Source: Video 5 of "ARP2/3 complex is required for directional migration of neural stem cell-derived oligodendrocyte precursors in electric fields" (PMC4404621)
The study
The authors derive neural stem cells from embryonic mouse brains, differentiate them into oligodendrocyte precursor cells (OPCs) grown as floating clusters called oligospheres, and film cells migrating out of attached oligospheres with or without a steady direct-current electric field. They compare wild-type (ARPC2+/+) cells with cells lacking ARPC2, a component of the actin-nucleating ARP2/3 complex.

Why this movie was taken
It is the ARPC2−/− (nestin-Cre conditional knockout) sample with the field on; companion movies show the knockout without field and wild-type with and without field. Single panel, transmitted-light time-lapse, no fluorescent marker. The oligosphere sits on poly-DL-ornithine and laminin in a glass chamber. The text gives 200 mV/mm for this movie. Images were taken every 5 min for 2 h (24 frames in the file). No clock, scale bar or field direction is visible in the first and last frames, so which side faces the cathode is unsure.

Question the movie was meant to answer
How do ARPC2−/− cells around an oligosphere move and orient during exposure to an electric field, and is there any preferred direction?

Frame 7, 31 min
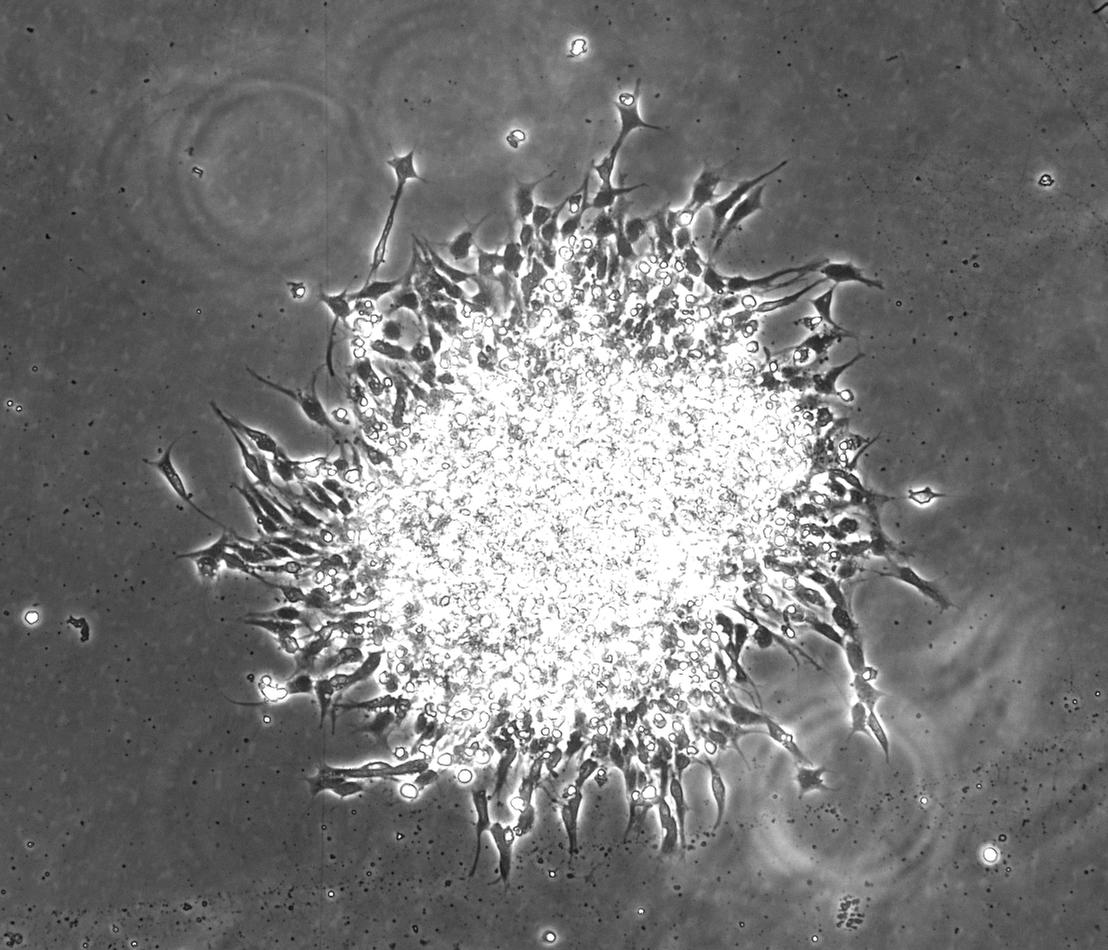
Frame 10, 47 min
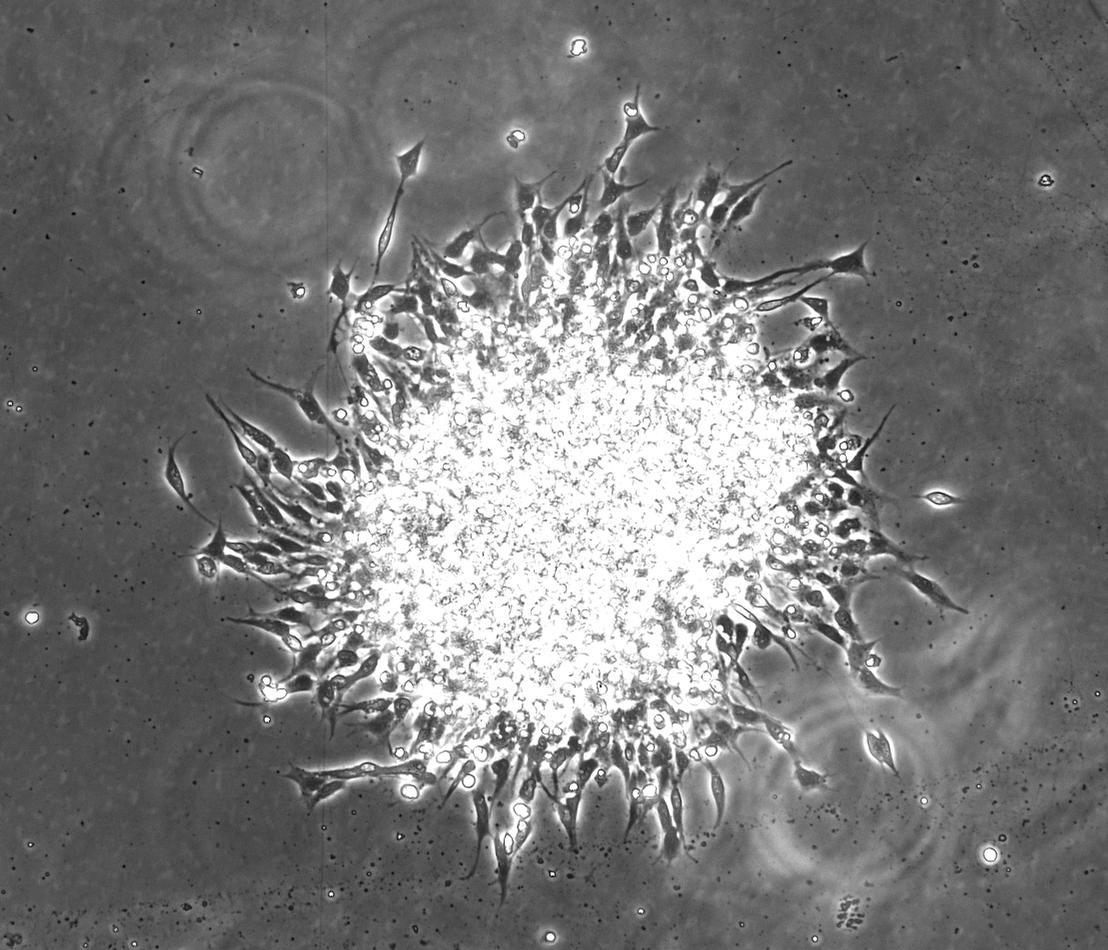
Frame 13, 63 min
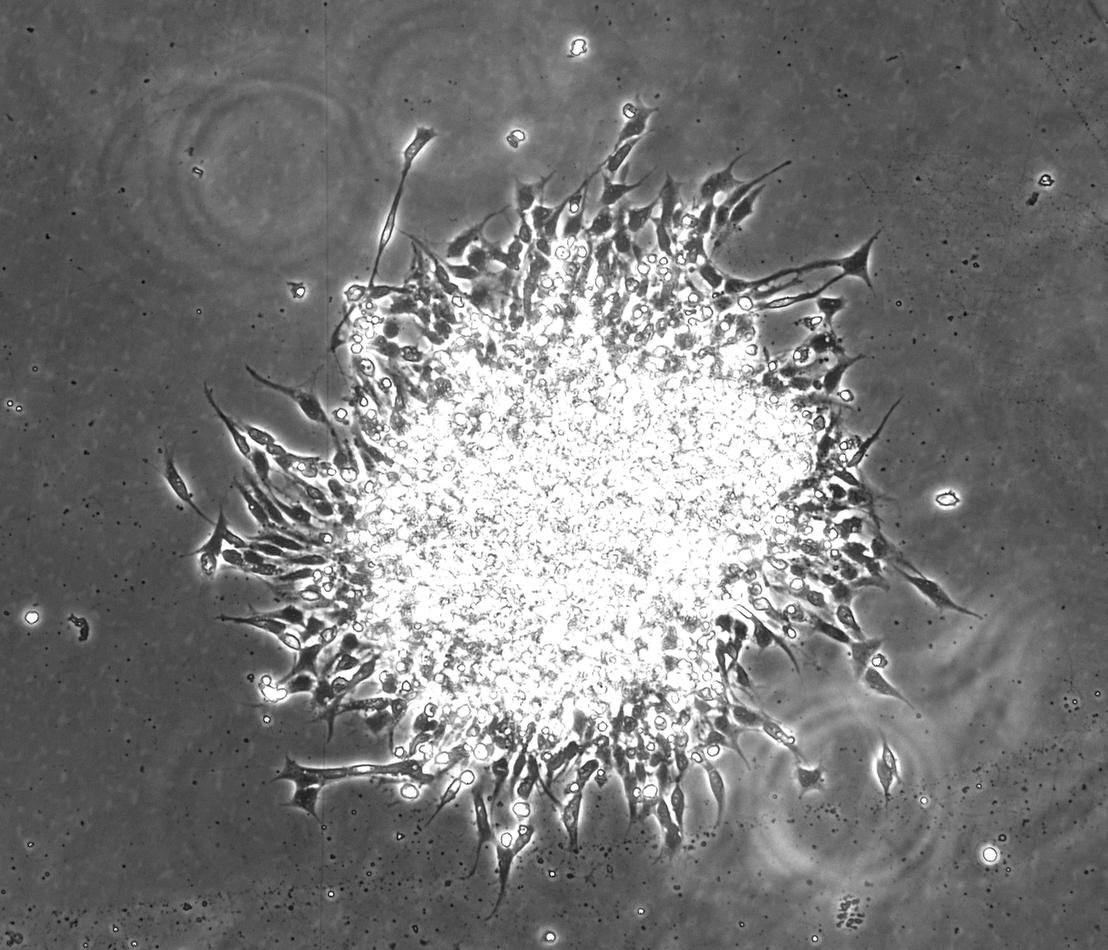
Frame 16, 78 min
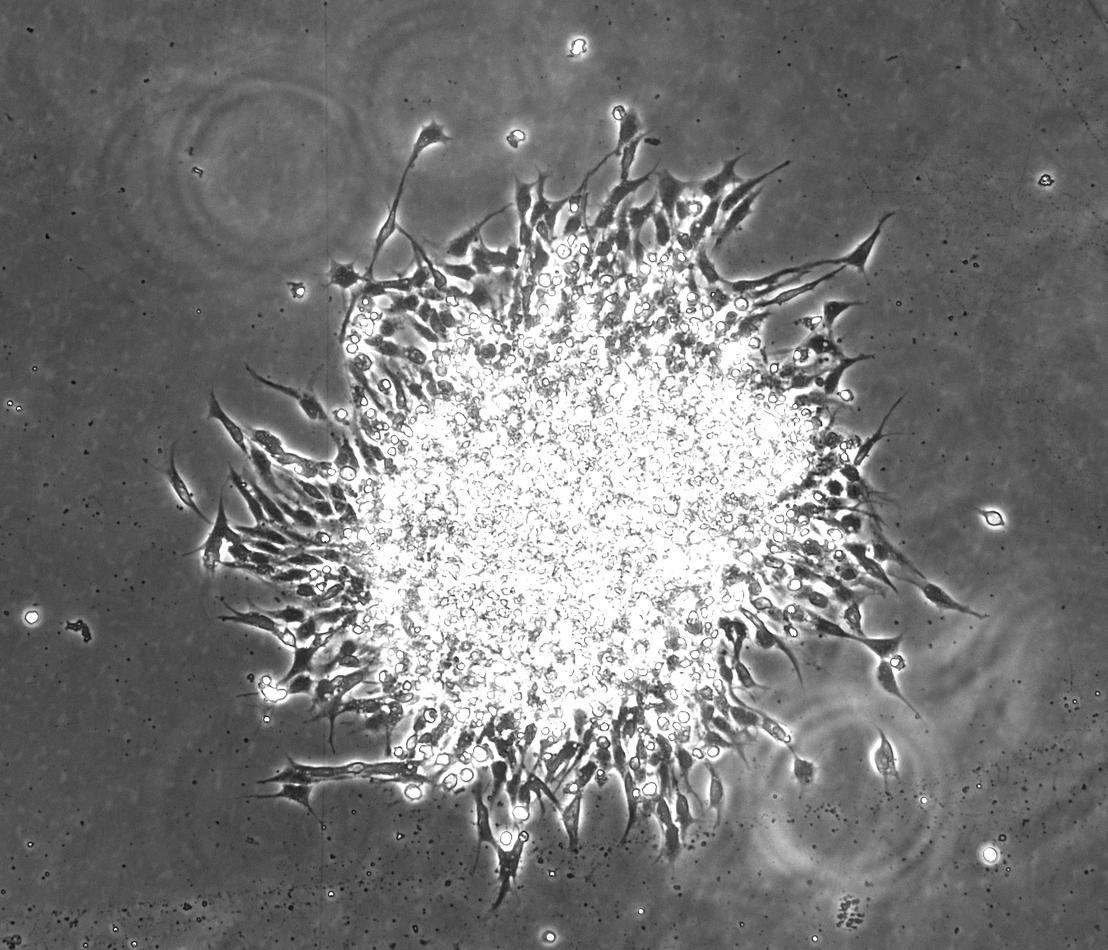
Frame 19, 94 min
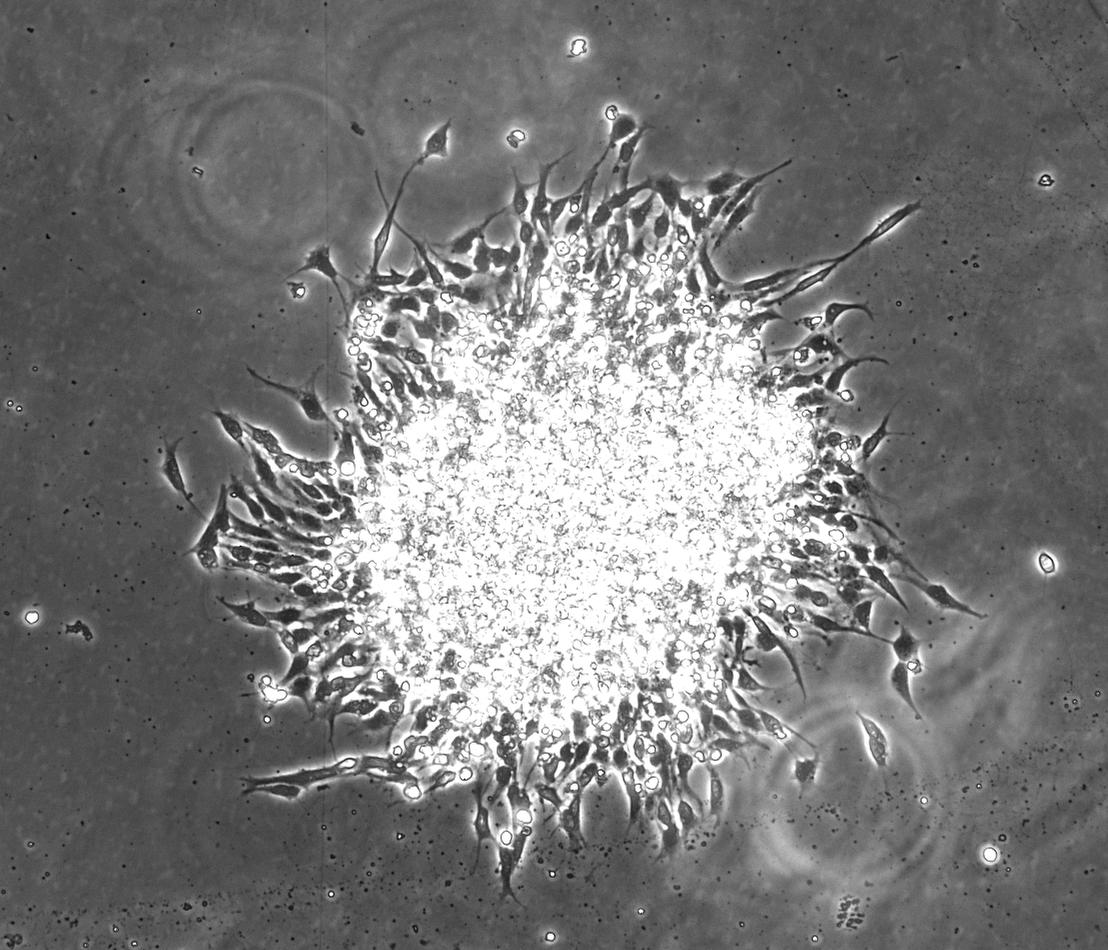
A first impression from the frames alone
A second body climbs the tether while the leader advances and slips back once it stalls. Seen: a spindle-shaped swelling emerges at the tether base at about 16-21 min and climbs until about 63-73 min. The leader makes its main advance at about 47-73 min. After that the leader swings only slightly rightward and stalls, the tether changes from straight to bowed, and the swelling drops back by 110-120 min. Inference: the two may be mechanically coupled, with the tether taut during advance and slack afterwards. The notes read the body as a follower cell using the leader's process as a track. It could instead be the true soma or nucleus moving inside one very long cell, with the triangular 'leader' as an enlarged growth-cone-like front. Saltatory nuclear movement inside a leading process is known in migrating neurons. If this is one cell, these ARPC2-null cells can separate front advance from soma transport over a long distance.

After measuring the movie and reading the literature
Follower cell climbs a leader's strand, then retreats
In one knockout cluster, a body that looks like a second cell climbs the thin strand behind a leader, mostly before the leader moves, and drops back after a third cell's process touches it, so one climb-and-retreat was seen and its cause was not tested.

No test available here can settle cell number or cause: there is no nuclear label, no strand cutting and no systematic count of contacts. What follows describes one strand in one movie, with a second pair for comparison.

At the upper left of this ARPC2-null cluster a leader sits at the end of a thin strand. A second body, already at the rim in frame 1, climbs about 80 px (roughly 55 µm) by 73 min. Drift cannot explain this, and a halo measure that ignores the hand picks recovers the same climb. The strand is nearly straight until 73 min and bends 15-29 degrees from 89 min.

The proposed coupling is not supported by the order of events. About three quarters of the climb is over by 37 min, before the leader advances at 42-84 min. Step sizes do not correlate. The body then drops back about 20 px, starting at 73-89 min by eye; the halo measure puts the fall later, complete by 99 min, and is unreliable afterwards. By eye the end of the movie is a plateau rather than the reported slip. In the upper-right pair, leader and follower do advance together, which favours coupling, but the follower does not slip when its leader recoils. Slip-back is therefore seen in 1 of 2 pairs.

The one-cell reading is unlikely but not excluded. Both bodies show nucleus-like texture in the same frames, the climber keeps its own trailing process, and the supposed growth cone rounds into a soma.

A third cell's process, not mentioned by the first reader, reaches the climber at 63-68 min and its edge forms a corner there before it retreats. Contact-triggered retreat is known for OPCs. Against it here, a neighbour touching or almost touching the strand of the upper-right pair was not followed by retreat, and the climber was already slowing. Retreat thus followed 1 of 2 contacts, and spontaneous back-and-forth movement is at least as likely.

The full sequence was not found in the companion movies, but only four regions in three of them were enlarged, so absence is not shown. The paper's text and Figures 4-7 do not describe or plot it.

The nearest paper opened reports field-induced chain migration of neurosphere neuroblasts. What remains is a small example of cells moving along one another without ARPC2: a new case of a known kind, of modest interest.

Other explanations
1. One long cell with a moving nucleus (about 4%). For: continuous dark strand. Against: two nucleus-like bodies at once; the 'front' becomes a rounded soma. Not excluded without a nuclear label.
2. Leader-follower mechanical coupling (about 20% as a contributor). For: the strand is straight during the advance and bowed later; the upper-right follower advances with its leader. Against: most of the climb occurs with the leader still, steps do not correlate, and the upper-right leader recoils about 25 px at frames 23-24 without the follower slipping (by eye).
3. Sister cells joined by a late bridge (about 4%). For: two bodies on one strand. Against: separation falls from 140 to 77 px and rises to 119 px, with no division seen.
4. Spontaneous back-and-forth motion of a rim cell, crossing coincidental (about 45%). For: climb already slowing, contact without retreat in the second pair. Against: close timing and deformation at the contact.
5. Stage drift: excluded by a check.

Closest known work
Nearest: PMC4333314 (opened): an applied field makes mouse SVZ neurosphere neuroblasts migrate in chains, with N-cadherin raised and processes extending over other cells. Same: sphere outgrowth in a field, cells moving along each other. Differs: wild-type neuroblasts, no described reversal of one follower.
PMC13542502 (opened, passages): OPCs move in neuroblast chains with saltatory soma translocation; OPC-OPC contacts not observed. Differs: different partner cell, no ARPC2 loss.
PMC8766310 (opened, passages; review): OPCs retract and turn after touching other OPCs. Differs: no tether or climbing.
PMC3367809 and PMC3648797: search openings only, not opened.
What is left as new: one resolved climb-and-retreat (plus one climb without retreat) between ARPC2-null cells.

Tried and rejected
Opening-based body segmentation failed in many frames and caught a rim neighbour in frames 2-3. Lagged step correlations reach -0.76 to +0.57 only at lags of ±6 frames, with few and smooth points; not used as evidence. During the climb rho is -0.53, p = 0.10, against coupling but not significant. A first bow measure missed the bend because it left out the upper strand; a path traced body to body recovered it. Halo tracking agreed on the climb but not on the start of the retreat, and failed in frames 1-3 and 21-24. The first lower-left crop missed its group; redone, bodies lie on a shared strand but were not tracked. The long strand in Video 2 has a free tip cell and a basal body that does not climb. A Video 3 leader with a long trailing process shows no climber in the sampled frames.

